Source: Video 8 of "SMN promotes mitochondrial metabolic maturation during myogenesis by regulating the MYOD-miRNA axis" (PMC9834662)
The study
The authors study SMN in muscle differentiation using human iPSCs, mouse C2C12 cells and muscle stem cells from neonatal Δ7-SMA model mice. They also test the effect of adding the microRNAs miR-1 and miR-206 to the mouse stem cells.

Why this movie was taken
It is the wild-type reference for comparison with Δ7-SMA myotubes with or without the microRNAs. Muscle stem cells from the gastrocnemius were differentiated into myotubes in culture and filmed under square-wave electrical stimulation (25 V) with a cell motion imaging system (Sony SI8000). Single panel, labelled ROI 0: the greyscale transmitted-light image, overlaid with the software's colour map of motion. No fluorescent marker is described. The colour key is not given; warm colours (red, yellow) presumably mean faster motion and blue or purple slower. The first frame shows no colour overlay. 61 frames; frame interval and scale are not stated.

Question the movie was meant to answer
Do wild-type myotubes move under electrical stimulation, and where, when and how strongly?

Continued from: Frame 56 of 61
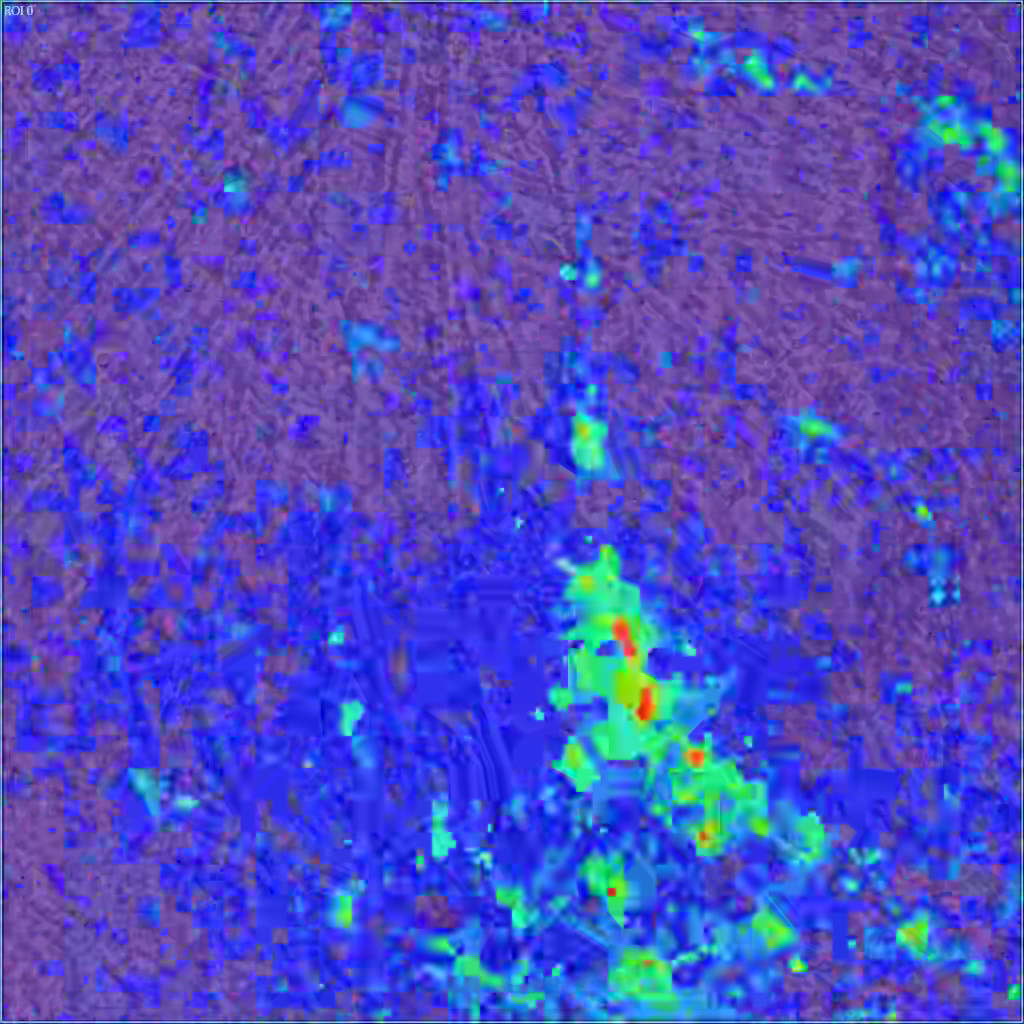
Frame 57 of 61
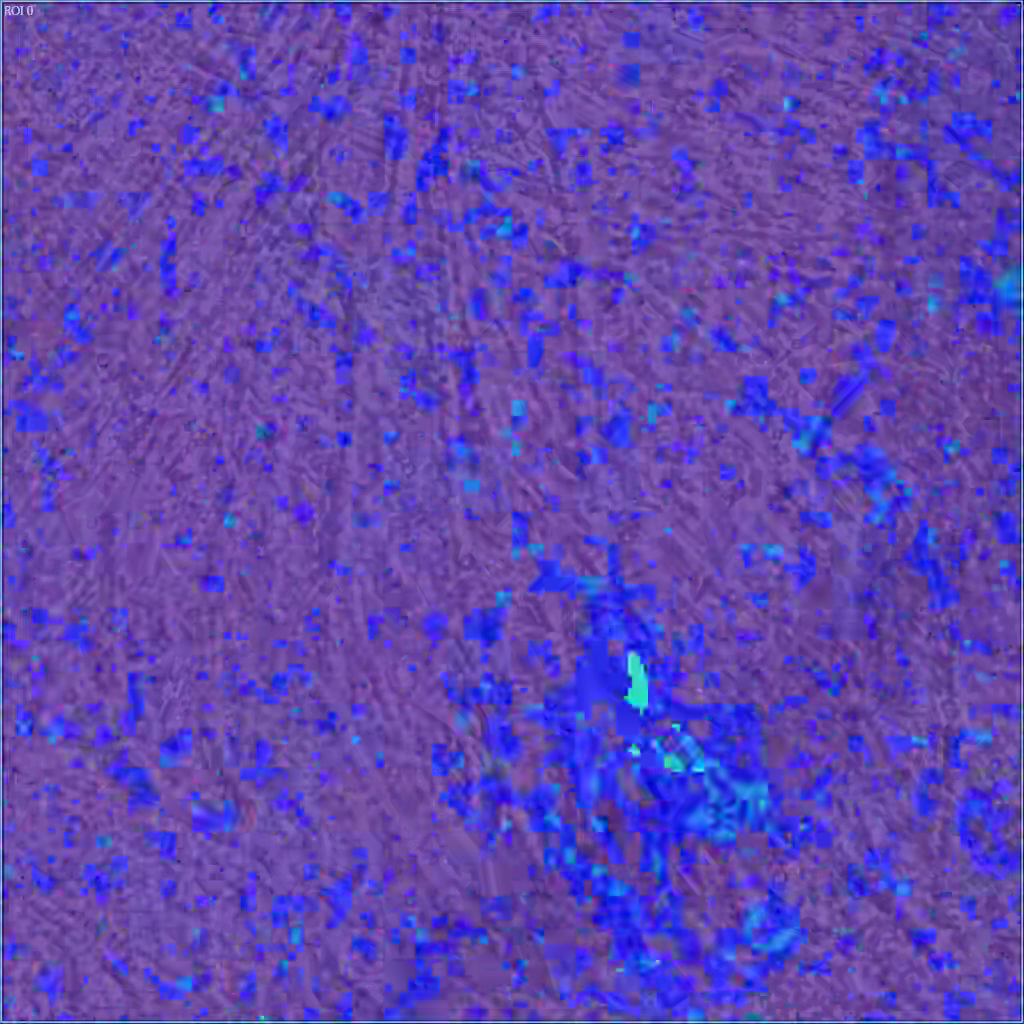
The wild-type myotubes end the fast phase of this response within one frame step, as after earlier, broader twitches. The slow sheet beside the central tract drops to the slowest class along with the small moderate strands inside it. This again suggests that much of it was neighbours dragged while the tract pulled, and its loss alongside the tract's slowing is what passive coupling predicts.

The central tract still moves slowly along its axis and branches, with one short segment at moderate speed where it was fastest at frame 56. Its myotubes may be finishing shortening or beginning to re-lengthen. I attributed such stragglers to slower calcium kinetics, but cells that move fastest could also stay detectable longest while slowing at the same rate as others.

The curved outlying tract and flank strands fall to slow remnants, so prolonged movement in flank cells looks less consistent than I suggested at frame 53.

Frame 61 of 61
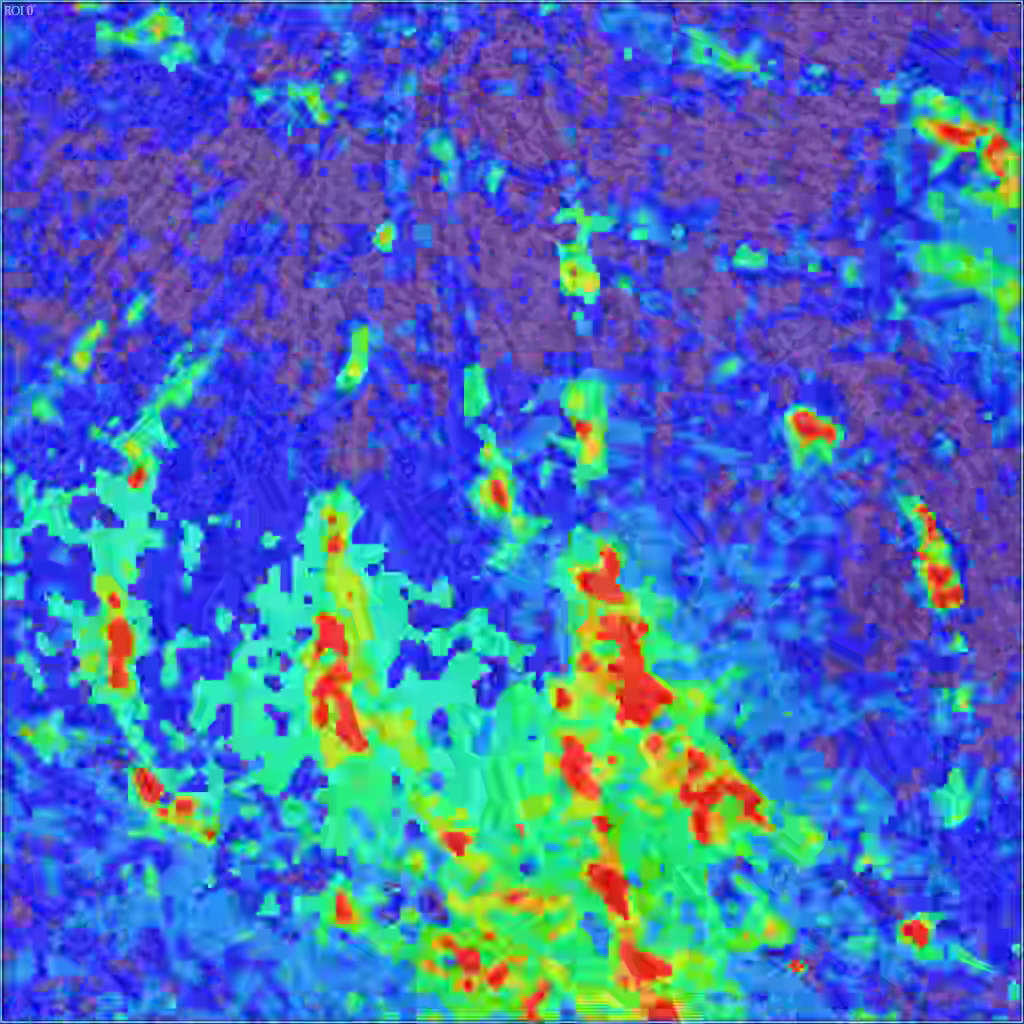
The wild-type myotubes relax, one fires alone, and then the culture twitches together again. At frame 58 slow motion spreads from the central tract into neighbours that were still at frame 57, which fits re-lengthening as SERCA clears calcium, and it fades by frame 59. At frame 60 a single strand running out from the convergence zone moves fast along its axis while nearly everything else rests, probably through spontaneous calcium release. That stretch is slow again at frame 61, so it did not obviously lead the next response.

At frame 61 several central tracts, both flanks and the curved outlying tract speed up within one step, again favouring a shared field pulse. The segment still moving at frame 57 is again among the fastest. The broad moderate sheet is probably mostly dragged neighbours, and many cells near the convergence zone stay slow.

So strong a final response gives no sign of fatigue, although this twitch's relaxation is not recorded. Without a stimulus trace, pulse-locking remains inferred.

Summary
Neonatal wild-type muscle stem cells have fused into long, aligned myotubes that contract repeatedly. A field pulse probably depolarises them, ryanodine receptors release calcium, myosin shortens the sarcomeres, and SERCA then clears the calcium. The map shows only the resulting motion.

After near-rest and slow local movement (frames 2-4), distant strands first moved fast at frame 8. Broad, near-simultaneous responses followed at frames 13 (moderate), 17, 23, 32, 40, 50 and 61, with more focal ones at 28, 47 and 56. Each fast phase lasted about one frame step. Slow motion often returned one to three frames later (frames 19, 25, 35, 52 and 58), probably as re-lengthening, before the layer quietened. No sustained contraction appeared.

The same central strands led repeatedly, amid slower sheets that were probably dragged neighbours. Cells near the convergence zone contributed little. Single strands also moved almost alone: an inner fanned-out strand at frames 15 and 29, its outer neighbour at 24, 30 and 42, a flank strand at 48 and one near the convergence zone at 60. These were probably spontaneous; in C2C12 cultures a few myotubes contract without stimulation, whereas pulses synchronise most of them (PMC3534077). Motion at frame 61 was as strong as at 23, with no sign of fatigue.

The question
The movie answers the question partly. It clearly shows that wild-type myotubes move, and where: mainly along central tracts and a few flank strands (frames 17, 32, 50 and 61), with quiet intervals at frames 22, 38-39 and 55. Timing is known only in frames. Near-simultaneous onsets in distant cells favour electrical triggering, but without a stimulus trace or unstimulated control this remains inferred, and some bursts look spontaneous. Strength is only relative: about 24-27% of the field reaches moderate speed or faster at frames 23, 32, 40 and 61, about 5% at 17 and 50, and 4% at 28 and 56. Speed is not force and the colour key is missing. SMN's role requires a quantified Δ7-SMA comparison with matched pulses and colour scale.

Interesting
1. The response maps recur. Frames 23, 40 and 61 are nearly the same pattern, frames 17-19 resemble 50-52, and 28 resembles 56. The culture may repeat one stereotyped twitch that is sampled at different phases, or recruit a few fixed groups of cells. Recurrence is clear, cause uncertain; faster imaging with logged pulses, then α-actinin and adhesion staining of the same cells, would distinguish these.

2. The curved outlying tract moves at frames 23, 28, 32, 40, 56 and 61 but is quiet at 17 and 50, although 28 and 56 engage less of the field. A single ladder of excitation thresholds does not explain this easily; different twitch phases or cell-specific orientation to the field could. Confidence is good for the difference and low for its cause. A voltage ramp with faster imaging would test it.

3. Responses in this culture come more often and less evenly than in other movies of the study: another wild-type culture responds at frames 10, 27, 43 and 60, and a microRNA-treated Δ7-SMA culture at 12, 29, 45 and 62. A shared 16-17-frame interval suggests a common pulse train, if frames mean the same time in each. From frame 17, intervals here loosely fit a third of it (about 5.5 frames), but no period stands out from chance in this movie alone. Some responses may be paced and others spontaneous; calcium recordings with stimulation on and off would separate them.

